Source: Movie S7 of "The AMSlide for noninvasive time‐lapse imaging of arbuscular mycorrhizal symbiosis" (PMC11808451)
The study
The authors built the AMSlide, a small 3D-printed chamber with a coverslip window, in which a whole plant grows in sand while its roots are imaged by confocal microscopy without being uprooted. They designed it for roots hosting arbuscular mycorrhizal fungi.

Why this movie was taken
It tests the chamber on roots without mycorrhizal fungi. A rice plant was grown in AMSlide 3 for 12 days before imaging. It carries two reporters: eCFP-Lti6a, marking the plasma membrane (cyan), and H2B-mCherry, a histone marker labelling chromatin in nuclei (red). The single panel shows a root tip among particles of the growth substrate; the paper does not say what the red signal outside the root is. Each frame is a summed projection of a 24 µm deep volume, taken every 45 s for about 150 min; the clock printed in the frames is in minutes. Scale bar 50 µm.

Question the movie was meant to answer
What do the root tip, its cells and its surface do over about two and a half hours in the chamber?

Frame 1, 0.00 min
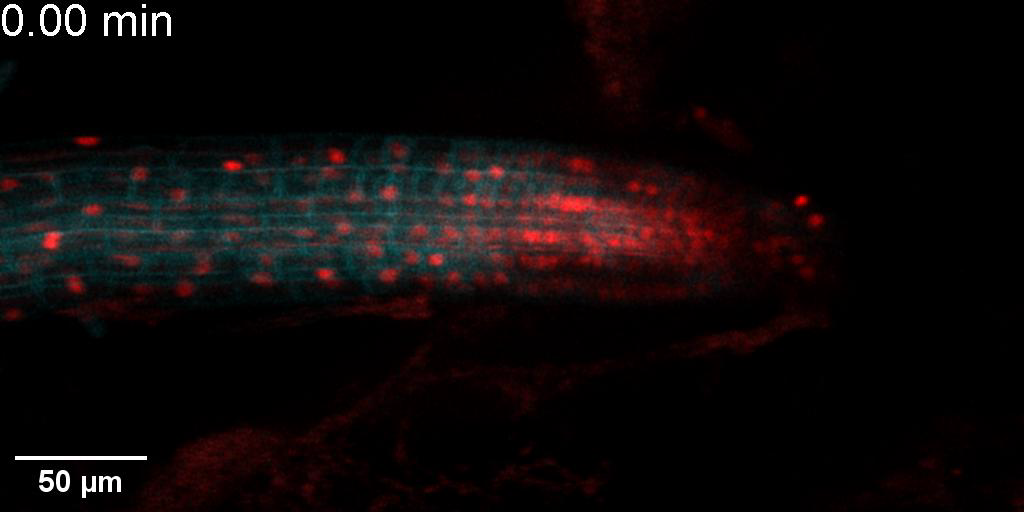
A rice root tip is a self-renewing growth machine. Stem cells and their dividing daughters in the meristem feed files of cells backward, where the cells stop dividing and lengthen by water uptake and wall loosening, driving the tip forward. At the front, a root cap protects the meristem, secretes lubricating mucilage and sheds its outer cells. This root is only about 60 µm wide, so it is probably a fine lateral.

The zones can already be read from the reporters. H2B-mCherry nuclei crowd together behind the tip, brightest in the inner files, as expected of small meristematic cells. Farther back, the nuclei are more widely spaced and eCFP-Lti6a outlines longer cells in continuous files, so these cells have probably begun elongating. The membrane signal is weaker toward the apex. A few separate nuclei at the extreme tip probably belong to loosening cap cells. An elongated body with one bright spot, lying free beside the tip, could be a shed cap cell with its nucleus. The strand along the opposite flank could be mucilage, cell remains or substrate.

The root looks intact, but one frame cannot show growth. The movie will test whether the tip advances, cells divide and elongate, and the cap sheds while the root stays undisturbed in sand.

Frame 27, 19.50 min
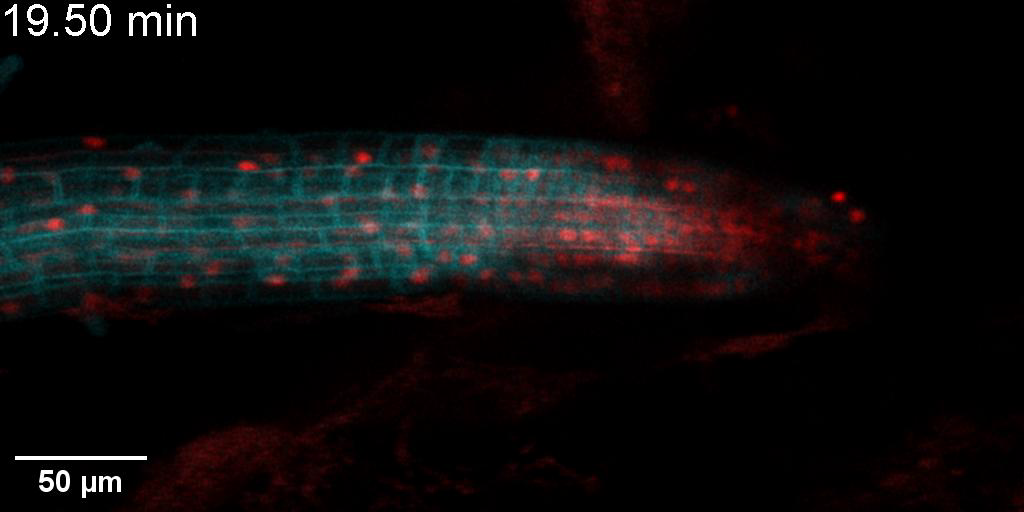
The root is growing, pushed from behind by elongating cells. The apical nuclei advance steadily by about 14 µm past stationary substrate, roughly 0.7 µm per minute. Meristem nuclei move about as far as the cap nuclei, so the tip rides forward almost as a unit. Farther back, displacement falls to about 10 µm just behind the meristem, 5–6 µm farther back and less than 1 µm in the rearmost cells. The expansion is therefore spread through the files behind the meristem, as turgor stretching loosened walls would produce, and this supports the earlier guess of an elongation zone. I see no clear mitosis; division in any case contributes little to advance over 20 minutes.

The advancing cap draws the front of the flank strand forward, while the strand's bright middle stays almost in place and its link to the substrate behind thins out. The strand is therefore being stretched between tip and substrate, as sticky mucilage or cell remains would be. The putative shed cell's spot travels forward with the root, so "lying free" was too strong: mucilage may still tether it. On the flank away from the strand, one epidermal cell begins to bulge, by only about 1 µm so far. Sharper eCFP-Lti6a outlines and dimmer H2B-mCherry could reflect focus shift or bleaching, not changed expression.

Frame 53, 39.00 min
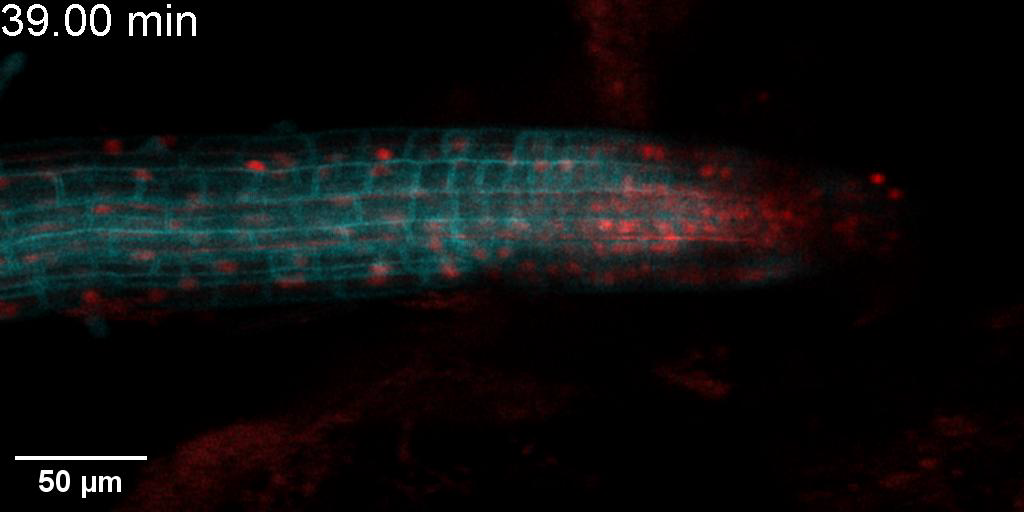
Growth continues undisturbed, slightly faster if anything: the cap nuclei advance about 15 µm in 19.5 minutes (roughly 0.8 µm per minute) without pausing. Cells about 150–240 µm behind the apex still do most of the pushing. Tissue shifts about 4 µm at the rear of that stretch and 12 µm at its front, whereas the meristem ahead adds little length. No division is evident.

The tip is now also steering. The apical nuclei drift about 8 µm sideways as the root curves gently, probably because cells on the outer flank elongate faster. Gravity, contact with substrate or natural oscillation could cause this.

The epidermis is starting what is probably a root hair: one cell on the inner side of the bend raises an eCFP-Lti6a-outlined bulge from about 1 to 4–5 µm, while still being carried forward by elongation. Farther back, another epidermal cell's membrane forms a bright dome inside the root's outline, and a nucleus comes to lie beside it by 32–39 minutes; this may be a second hair initial seen face-on.

The stretched strand gives way between 20 and 22.5 minutes. Its main part recoils from the cap, moves away from the root and stays put after about 29 minutes, leaving a stub on the tip. The sideways drift is gradual, with no jump at the break, so release of the strand is unlikely to explain it.

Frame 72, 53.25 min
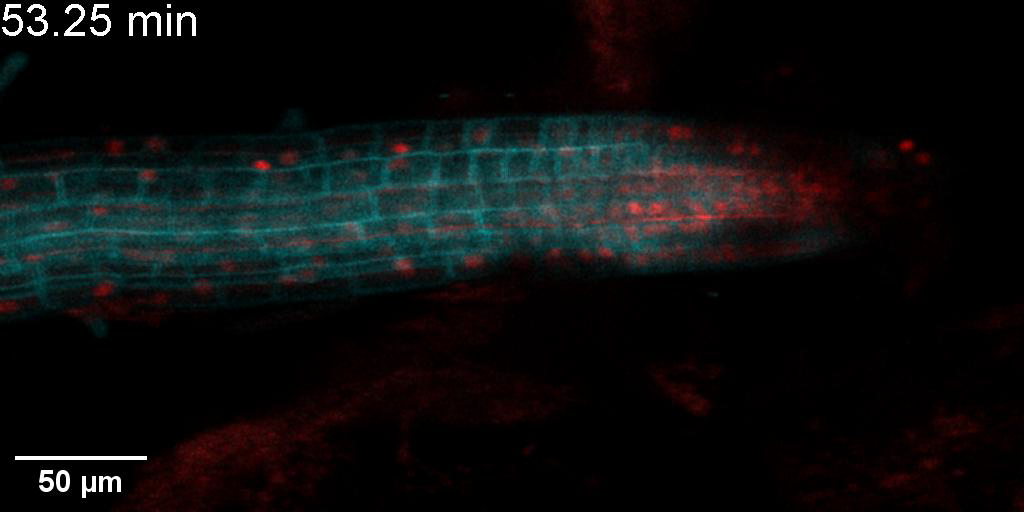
The root is now turning about as fast as it lengthens. Over 14 minutes the cap nuclei advance about 11 µm along the original axis, still roughly 0.8 µm per minute, but also swing about 13 µm sideways, around twice the earlier lateral rate and without a sudden jump. The meristem nuclei shift about 6–8 µm sideways, and the rear of the elongating stretch hardly moves sideways. The bend therefore forms mainly among elongating cells, and the meristem and cap are swung round ahead of it.

Membranes on the outer flank move forward up to about 1.5 µm farther than those on the inner flank at a similar distance behind the tip. This supports slightly unequal elongation. Auxin redistribution drives such asymmetry in root gravitropism, but gravity's direction is unknown here, and contact or natural oscillation remains possible.

The probable root hair on the inner flank now stands about 9 µm tall, having gained 4–5 µm (0.3 µm per minute), faster than before. In the possible second initial farther back, the nucleus has settled over the membrane dome.

The two cap nuclei keep their spacing, so these cells have not visibly detached. No mitosis is evident.

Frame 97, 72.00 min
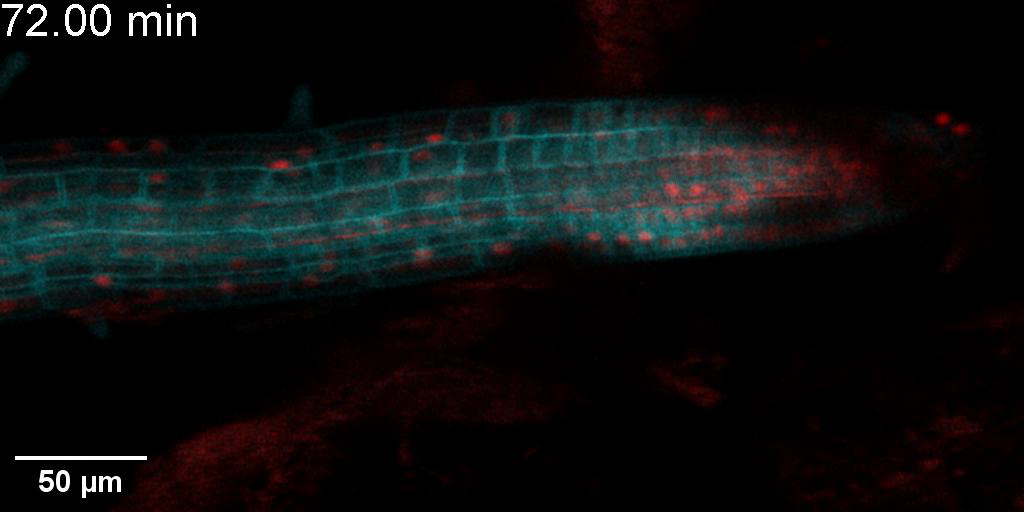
The epidermal bulge has become a growing root hair. On the inner side of the bend, about 250 µm behind the tip, its eCFP-Lti6a outline lengthens by roughly 9 µm, about 0.5 µm per minute, faster than in either earlier interval. This acceleration from a shallow bulge into a narrow tube fits the change from hair initiation to tip growth. In other root hairs, exocytosis delivers new membrane and wall to one expanding dome, adding absorptive surface where the root is finishing its elongation; a change in focus could account for only part of so steady an extension. The nucleus that is probably the hair cell's stays inside the cell body below the hair.

The organ still elongates: cap nuclei advance about 14 µm in 18.75 minutes (0.75 µm per minute), meristem nuclei about the same. Turning eases, with the cap moving about 10 µm sideways, roughly half to two-thirds of the previous rate. Outer-flank membranes still lead inner ones slightly over much of the bend, by about 1 µm or less. Individual nuclei can also migrate within their cells, so they are weaker evidence for unequal elongation than membranes. Cap nuclei remain paired, and mitosis is not evident.

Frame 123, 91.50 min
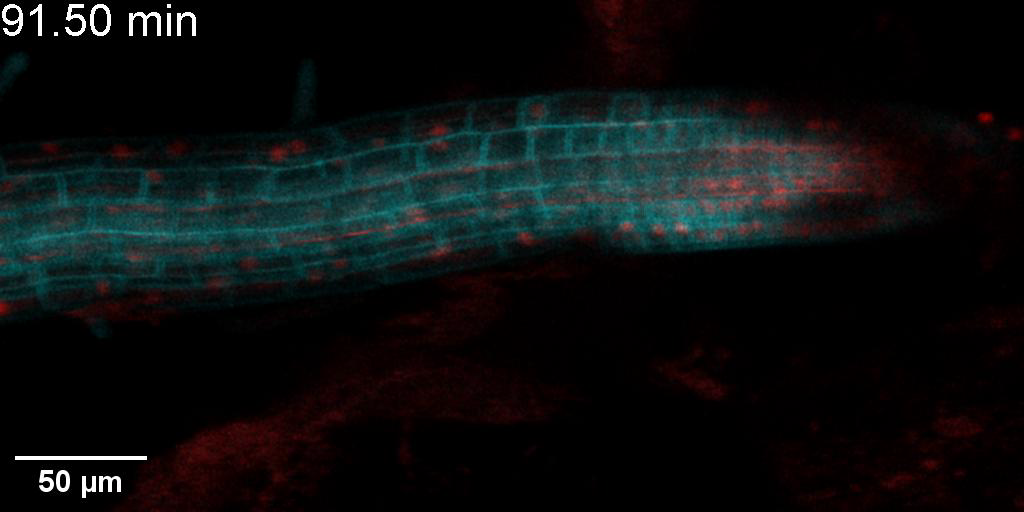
The young root hair now has better support: its eCFP-Lti6a outline extends steadily by about 10 µm (0.5 µm per minute) from a nearly fixed base. Two other protrusions farther back change little, so a focus shift is a poor explanation. Growth concentrated at the hair's tip remains the likely mechanism, though the movie cannot show secretion.

The root keeps elongating while its turn almost stops. Meristem nuclei advance 13–15 µm but move only about 3 µm sideways, and the cap nuclei show little net sideways motion, so the tip is probably straightening. Balanced flank growth or contact with the nearby particle could explain this. Cross-membranes advance about 10 µm just behind the meristem, 7 µm farther back and almost nothing at the rear, locating the elongation more reliably than nuclei.

The cap nuclei separate gradually from about 8 to 12 µm, the leading one moving faster. Cap cells may be loosening, or nuclei may be shifting inside them; neither cell has visibly detached.

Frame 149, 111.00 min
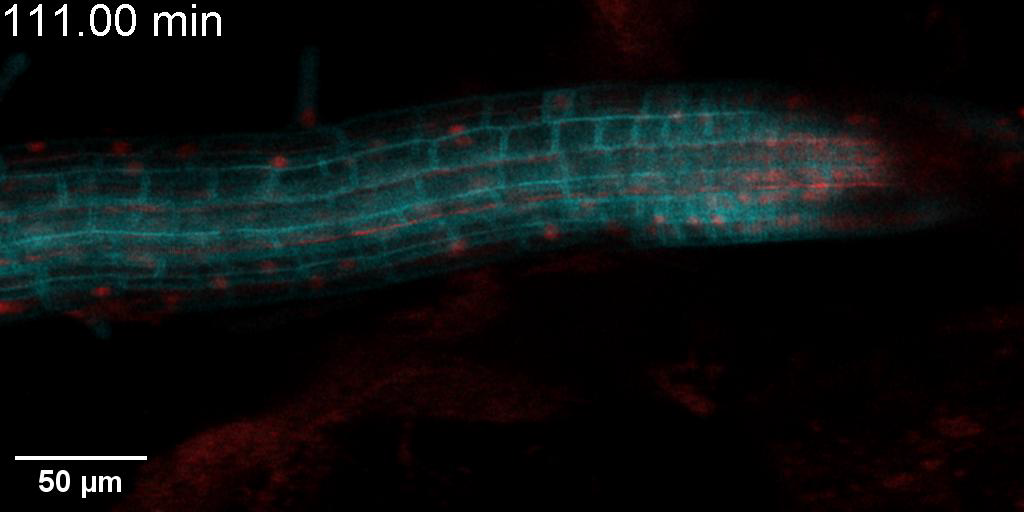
The growing root hair draws in its cell's nucleus just as its outgrowth stops. Of two adjacent H2B-mCherry nuclei near the hair, one stays behind. The other hesitates below the hair until about 100 minutes, then crosses roughly 11 µm in 8–9 minutes (about 1.2 µm per minute) and lies in the hair's flared base from 108 minutes. In Arabidopsis, actin carries the nucleus to the hair initiation site and then behind the growing tip (PMC13596882), and it enters the tube about 80–120 minutes after initiation, depending on medium stiffness (PMC11178823). Entry here, roughly 90 minutes after the first bulge, fits that timing, and a similar mechanism is likely. The eCFP-Lti6a-outlined hair grows at nearly its former rate until about 99 minutes, then slows and almost halts by 105 minutes after gaining about 5 µm, though its tip could have tilted out of the imaged volume.

The root still elongates at about 0.75 µm per minute: meristem nuclei advance 14–15 µm, against about 2 µm for cross-membranes below the hair. Sideways motion stays near 3 µm, and the tip holds its direction. The leading cap nucleus has left the field through growth and the second is at its edge, so cap shedding can no longer be judged from them. Mitosis is not evident.

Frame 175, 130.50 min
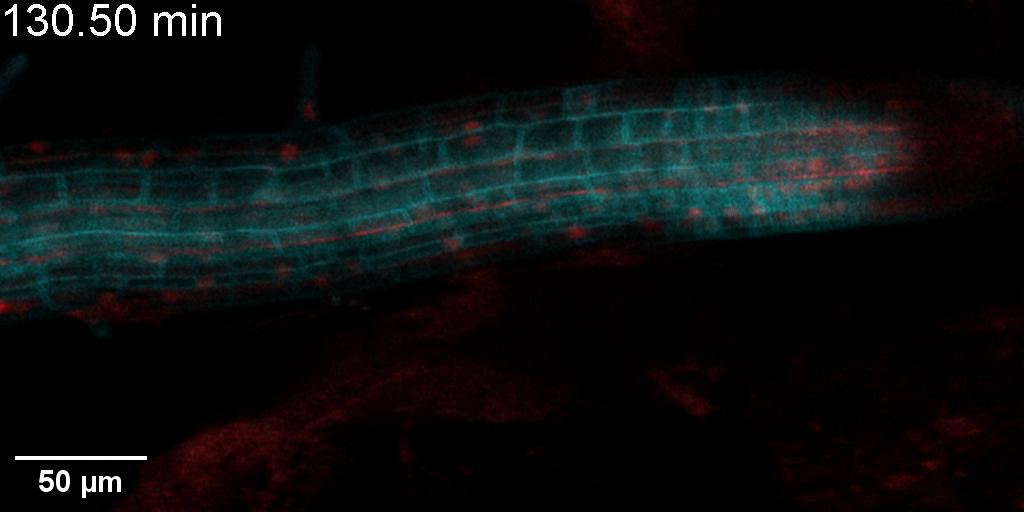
The root begins to turn again. Its meristem axis, steady since the earlier bend eased, swings by about 3–4° toward the same side, and the meristem nuclei move 4–5 µm sideways, more than in the last interval. Rice primary roots have been filmed alternating bending and straightening as they circumnutate (PMC11477179), so a slow oscillation is one possible cause; gravity and contact remain others.

Forward growth holds and may be quickening: meristem nuclei advance about 15–16 µm (0.8 µm per minute). Cross-membranes move less than 1 µm near the hair, about 6 µm midway and 10–12 µm just behind the meristem. Individual cells there visibly lengthen, one from about 20 to 22 µm, so the elongation zone stays behind the advancing tip while older cells leave it and stop.

The hair's nucleus stays in the hair's base, creeping outward by about 2–3 µm. Actin-based positioning is probable. The hair itself gains no measurable length while its eCFP-Lti6a outline dims; tip growth has probably stalled, unless the tip lies outside the imaged volume. One meristem nucleus looks brighter and more compact near 127 minutes, but no separating daughter chromatin is resolved, so mitosis remains unproven.

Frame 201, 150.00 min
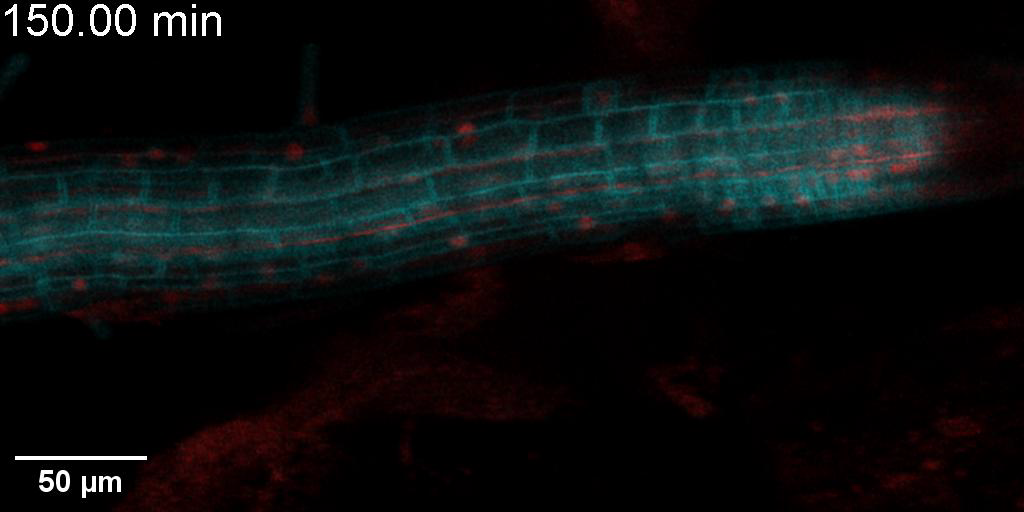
The root ends the recording growing faster than when it began and still turning. The front of its meristem advances 17–18 µm (about 0.9 µm per minute), its rear about 15 µm. Meristem nuclei also drift 5–6 µm sideways, and the meristem axis swings a further 4° or so toward the same side as the earlier bend. Cross-membranes move about 13 µm just behind the meristem, 8 µm midway and 4 µm farther back, and those below the hair stay still. Three consecutive cells between them lengthen by roughly 12–13% (for example, about 22 to 25 µm), the clearest evidence yet that stretching cells, probably driven by turgor on loosened walls, supply the advance.

The hair's nucleus wavers within the hair's base: it lies 1–2 µm farther out near 141–147 minutes, then slips back by about 2 µm, so it shows no sustained migration. The hair gains no measurable length, which fits stalled growth, though its tip could still lie out of the volume.

Over 150 minutes the root advanced about 115–120 µm, turned in two phases separated by a pause, and extended a probable hair to about 30 µm. No mitosis was resolved, and cap shedding remains unproven because the cap left view.

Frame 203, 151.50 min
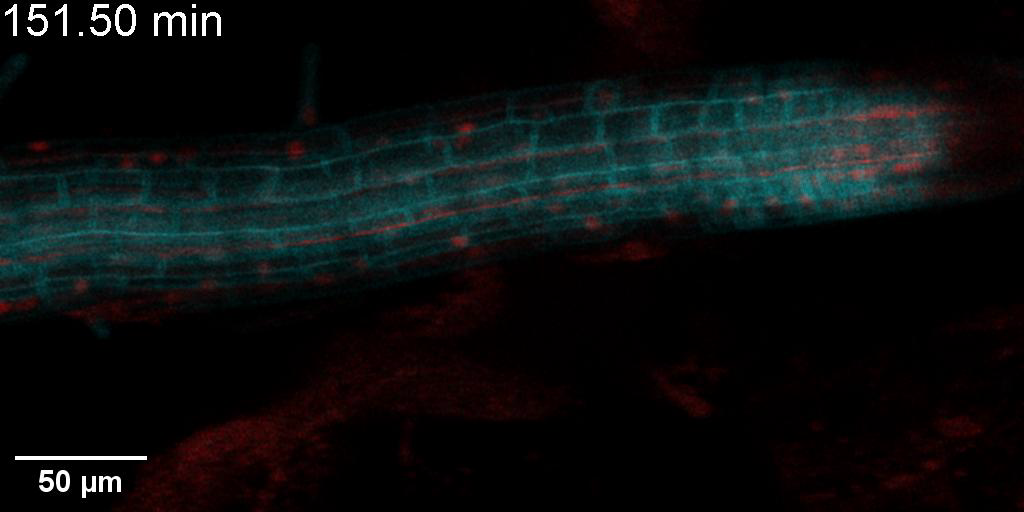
The root is simply continuing to grow, and 90 seconds is too short for anything new to show. The meristem nuclei creep forward by roughly 1 µm, compatible with the recent 0.8–0.9 µm per minute, while cross-membranes below the hair stay in place. Elongating cells behind the meristem therefore probably still supply the push. The interval is too brief to show whether the slow turn is continuing.

The probable root hair neither lengthens nor retracts measurably, and its H2B-mCherry nucleus remains in the hair's base. This is compatible with stalled outgrowth, but the interval is too brief to test that. Small changes in nuclear brightness and membrane sharpness are no larger than frame-to-frame variation, so they are not evidence of division or altered expression.

The recording therefore closes with a root still elongating in the chamber, with no visible sign of arrest or damage.

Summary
A root tip is pushed forward by the cells behind its meristem, which lengthen as turgor probably stretches loosened walls. The meristem supplies new cells and the cap leads through the substrate. Here the root advanced about 115–120 µm in 150 minutes, at 0.7–0.8 µm per minute for most of that time and about 0.9 at the end. eCFP-Lti6a cross-membranes moved about 13 µm just behind the meristem while those below the hair stayed still (130.5–150 min), and three consecutive cells lengthened by 12–13%. The growing zone thus travelled with the tip, leaving finished cells behind.

A strand, probably mucilage or debris, was stretched between tip and substrate and gave way at 20–22.5 min. The root turned sideways from about 20 to 72 min, fastest at 39–58 min, straightened slightly and held its direction until about 115 min, then turned gently toward the same side until the end. A probable root hair began as a bulge at about 15–20 min, accelerated to 0.5 µm per minute by 72 min, and almost stopped by 105 min at about 30 µm. Its cell's nucleus entered the hair's base at 100–108 min and stayed near there.

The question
The movie answers partly. Tip and cell behaviour are clear for elongation: the 0, 39, 91.5, 130.5 and 151.5 min frames show continuous advance past stationary substrate, two phases of turning (about 20–72 min and after 115 min) and lengthening cells. At the surface, an epidermal hair grew from a bulge to an extended outgrowth (19.5, 39, 72, 111 min). A second epidermal cell farther back raised a membrane dome that its nucleus met at about 45 min, but the nucleus moved on after about 77 min and the dome faded, so its fate is unclear. The chamber therefore permitted sustained growth, although no control gives the normal rate. Cell division and cap shedding remain unanswered: H2B-mCherry nuclei overlap in the summed meristem, no mitosis was resolved, and the cap began leaving the field after 91.5 min. The turn's cause is unknown.

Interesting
First, a nucleus crossed about 11 µm into the hair's base in under 10 minutes, just as outgrowth slowed to a halt. In Arabidopsis the nucleus enters 80–120 min after initiation (PMC11178823), close to the roughly 90 min here, but this hair stopped lengthening at that moment. I am confident of the movement; confidence in a real growth arrest is moderate, since the hair's tip could have left the volume, and low for any causal link. Imaging actin in deeper z-stacks, with and without latrunculin, would test this.

Second, the root turned, straightened a little and turned again toward the same side while forward growth never paused. Rice primary roots have been filmed alternating bending and straightening (PMC11477179), so natural oscillation is plausible, but gravity or touch could do the same. I am confident of the two phases, not their cause. Rotating the chamber, removing nearby particles, recording for longer and imaging an auxin reporter could separate these.

Third, some epidermal cells ahead of the hair look short and boxy, one with a clear nucleus (91.5–151.5 min). In rice any epidermal cell can make a hair, but hair-forming cells are generally shorter than their neighbours (PMC9811729), so these may be future hair cells. Confidence is low, since focus affects their outlines. Longer tracking with a hair-fate reporter would test it.

